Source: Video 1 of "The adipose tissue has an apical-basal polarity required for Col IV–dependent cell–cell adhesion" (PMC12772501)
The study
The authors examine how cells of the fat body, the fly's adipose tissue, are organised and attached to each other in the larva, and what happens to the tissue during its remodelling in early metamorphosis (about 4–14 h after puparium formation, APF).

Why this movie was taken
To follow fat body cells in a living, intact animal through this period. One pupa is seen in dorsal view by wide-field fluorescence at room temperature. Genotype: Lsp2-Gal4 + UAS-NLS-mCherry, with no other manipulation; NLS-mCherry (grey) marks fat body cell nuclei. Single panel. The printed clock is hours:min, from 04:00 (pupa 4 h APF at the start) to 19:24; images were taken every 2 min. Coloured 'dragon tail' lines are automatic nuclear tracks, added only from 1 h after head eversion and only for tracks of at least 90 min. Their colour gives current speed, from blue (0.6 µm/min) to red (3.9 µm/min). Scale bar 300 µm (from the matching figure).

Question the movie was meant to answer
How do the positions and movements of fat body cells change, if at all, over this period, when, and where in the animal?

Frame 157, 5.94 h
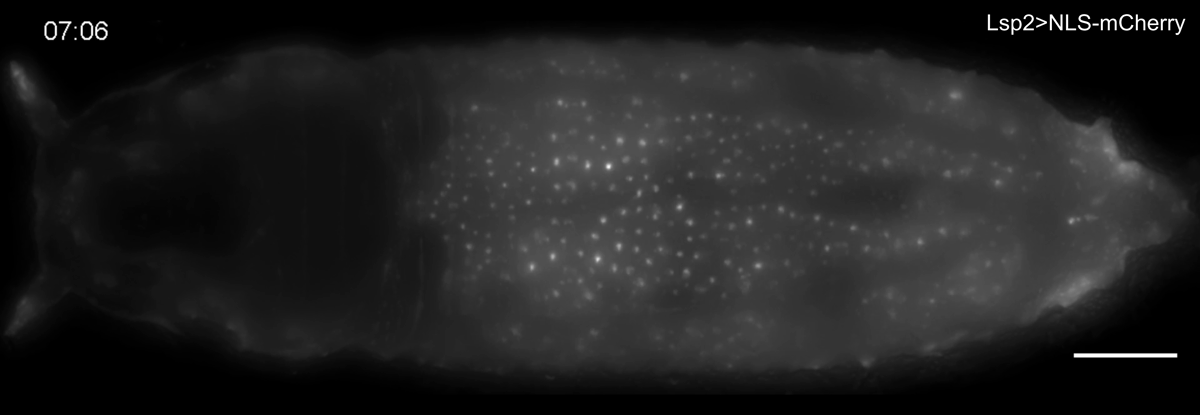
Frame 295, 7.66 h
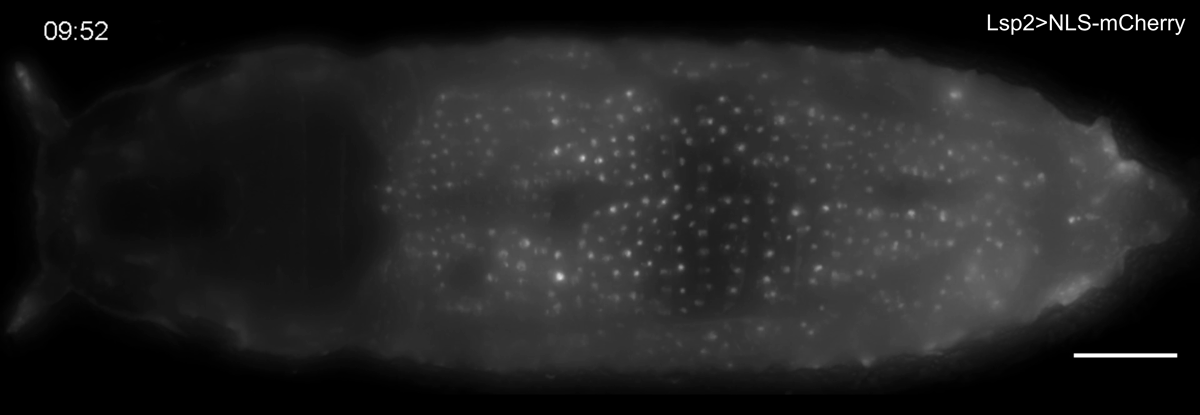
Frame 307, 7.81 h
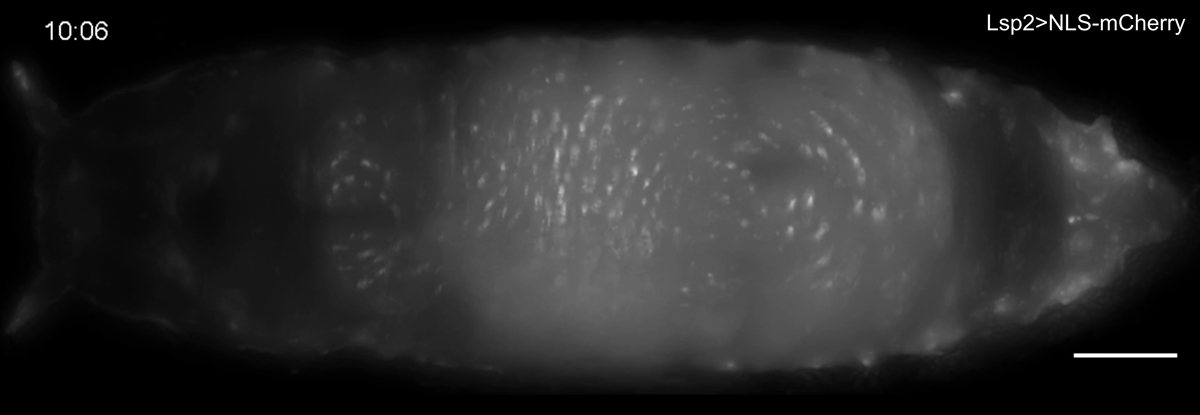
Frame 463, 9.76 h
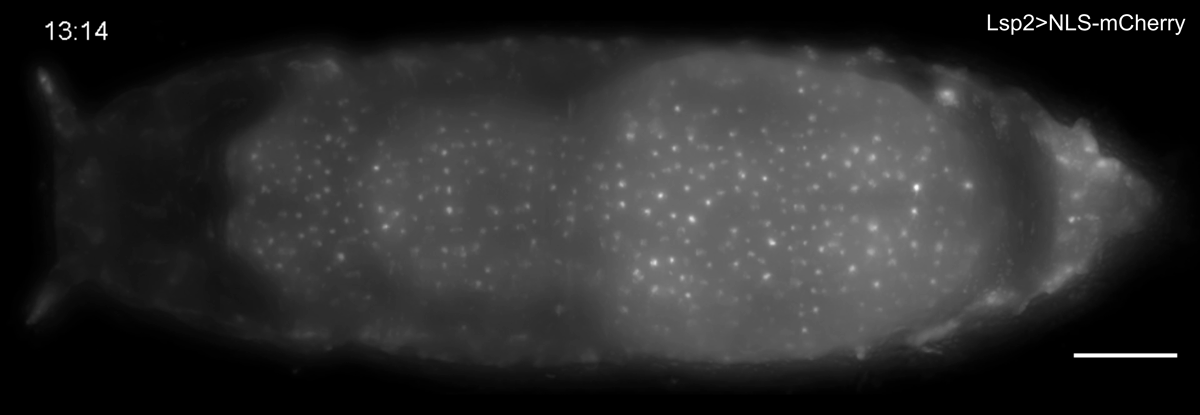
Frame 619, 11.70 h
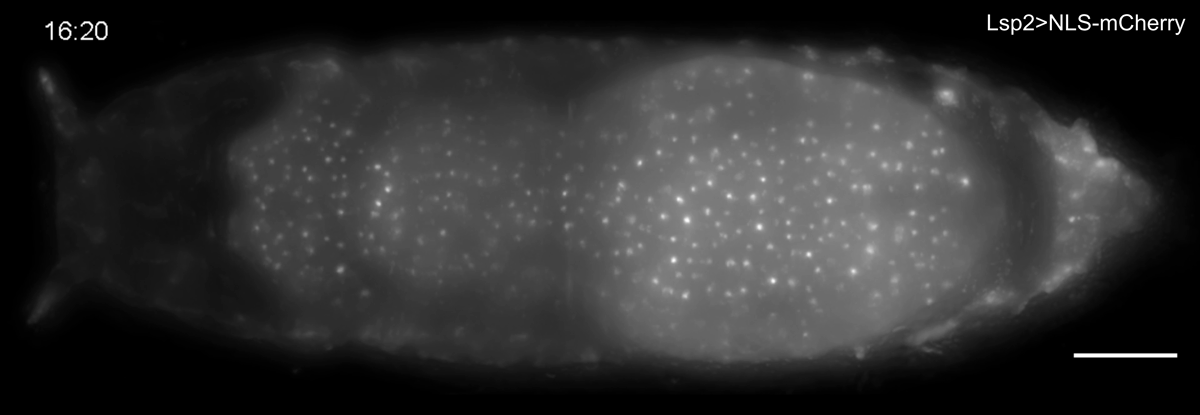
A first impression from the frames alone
Sheet order is lost within the same window as the eversion contractions. At 09:52 nuclei are still evenly spaced and partly in rows, with lobe edges traceable. By 11:04–11:44 no rows or lobe edges remain, and cells occupy all three body regions. Almost six hours of earlier shifting and bubble-like deformation did not visibly scatter the tissue. Loss of order is therefore abrupt and coincides with muscle-driven eversion. Inference: enzymes may weaken contacts and matrix silently beforehand, while mechanical force from contraction or haemolymph flow completes the separation. Contacts are unlabelled, so separation itself is inferred.

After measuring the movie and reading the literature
Fat body lobes scatter as the head everts
In the one fly pupa filmed, the two-lobed layout of the fat body is lost during the hour or so of body movements around head eversion, when its cells first appear in the head, but the local spacing of the cells does not drop at that moment and the movie cannot show whether the movements separate them.

What cannot be said comes first. There is one pupa, nuclei only, kept frames up to 4 min apart and no pupa with blocked contractions, so whether contractions separate fat body cells is untested. The movie shows coincidence.

Seen: before its head everts, the fat body lies as two lobes. They survive the rear retraction, by 09:56, and are still there at 10:02. By 10:06 nuclei sit ahead of the old thoracic edge and many appear as parallel streaks. The head window holds none before eversion, about 40 by 10:25 and 53 at 11:01, then stays near 40 to the end. The posterior midline gap fills, and whole-tissue motion stops near 11:10. Large-scale layout is thus lost abruptly, as the reader saw.

Against the reader: local spacing does not fall at eversion. In 12 of 12 comparisons (three regions, four thresholds) the pair correlation falls by no more than 0.05 or rises, and rows remain visible to 10:14. What is lost is the shape of the lobes, not the even spacing of cells.

Evidence for earlier loosening in this movie is mixed. Spacing order declines before eversion in two of three regions. Independent motion over half an hour rises off the dark disc but not on it, shows no trend at 11 min, and rests on few tracked cells early on. Stronger support comes from elsewhere: collagen contacts and polarity are gone at 3 h APF, and dissected tissue is 39% dissociated at 10 h. Ecdysone-receptor-blocked tissue stays in sheets although the head everts, with no head cells in 15 of 15 pupae.

My reading, inferred, is that hormone-driven weakening comes first and that eversion movements then carry and rearrange the cells. I tested whether cells move too fast to swim. The front advances ~500 µm in 22 min, but the body's leading edge advances nearly as much, leaving ~60 µm, within swimming speed. That argument is withdrawn; the remaining clue is the flat head count.

The source paper already says that cells move slightly apart and then spread soon after retraction and eversion. Contraction-driven entry is an older proposal, cited and rejected in Franz 2018 because myosin-blocked cells do not reach the head. Fragility followed by tearing at ecdysis is published for dendrites. New here, in one pupa, are only the head-filling time course and the persistence of local spacing. Filming myosin-blocked and ecdysis-blocked pupae through eversion would decide.

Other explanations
1. Cells already fully separated by 09:50, eversion only moves them. FOR: contacts lost early; no fall in local order at eversion. AGAINST: lobes coherent to 10:02; only 39% dissociated at 10 h elsewhere (staging and temperature differ). 0.4; not separable here.
2. Contractions tear a still-cohesive sheet. FOR: timing; dendrite precedent. AGAINST: EcR-DN sheets persist; rows and spacing persist. 0.15 as main cause.
3. Active swimming fills the head. FOR: Franz 2018 Zipper-DN; once body advance is subtracted, ~3 µm/min over 22 min is within swimming speed. AGAINST: 0 to ~40 nuclei during the ~30 min when the body itself moves, then no net gain for ~8 h while swimming speeds up; first-step relative gain ~75 µm in at most 4 min. 0.15.
4. Visibility: cells were deeper or occluded and were exposed as the head everted and the body shifted. FOR: front and body edge advance together; single dorsal wide-field view. AGAINST: the front advances over successive frames; the paper's EcR-DN heads are empty. 0.2 as major contributor.
5. Air bubble: the dark disc beneath the sheet (probably the ecdysis bubble described) changes spacing and explains some pre-eversion change. FOR: no non-affine trend on the disc but clear spacing change there. 0.5 as contributor.

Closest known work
Nearest: PMC12772501 (source, opened): same movie, same sequence; left as new are only the head-count time course and the absence of a local-order drop.
PMC6113741 Franz 2018 (opened): cites the older idea that abdominal contractions move cells into the head (Bond 2011, Cherbas 2003, neither opened) and argues from Zipper-DN for active migration instead. Same event; head filling not timed in the passages read.
PMC12148041 Andrieu 2025 (opened passages): swimming 3.2 µm/min in the head at 16 h, highest maxima 11-13; Zipper-DN cut speed 50-64% in all three compartments, so some Zipper-DN cells were evidently measured in the head.
PMC8464599 (opened passages): intact to 8 h, 39% dissociated at 10 h APF; no eversion imaging seen.
PMC8331185 (opened passages): ecdysis swings, haemolymph pressure, air bubble; no fat body.
PMC9856751 (opened passages): ecdysone makes dendrites fragile and ecdysis movements sever them; ecdysis was blocked there. Same logic, other tissue.
PMC3573115 (opened passages): protease-driven dissociation in moth. Jia 2014 unavailable.

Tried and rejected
Speed argument: my first reading took ~60 µm/min as proof of passive transport; the body edge moves with the cells, so it is withdrawn. Brightness-based abdomen-front and rear measures in a check fail at some times (abdomen front from 10:29; rear limited by the window) and are not used. Constellation matching: positive control barely above mirror null (0.49 vs 0.44), result not used. Neighbour retention over ~37 min: 0.86-0.94 before and 0.88-0.94 after, no step, survivor-biased. |psi6| and nearest-neighbour CV: little range; the CV, if anything, falls after eversion (~0.5 to ~0.42). Two scripts stopped on index errors; rerun in a check. A guessed id was not in the collection; Bond 2011, Nelliot 2006 and Cherbas 2003 not found.

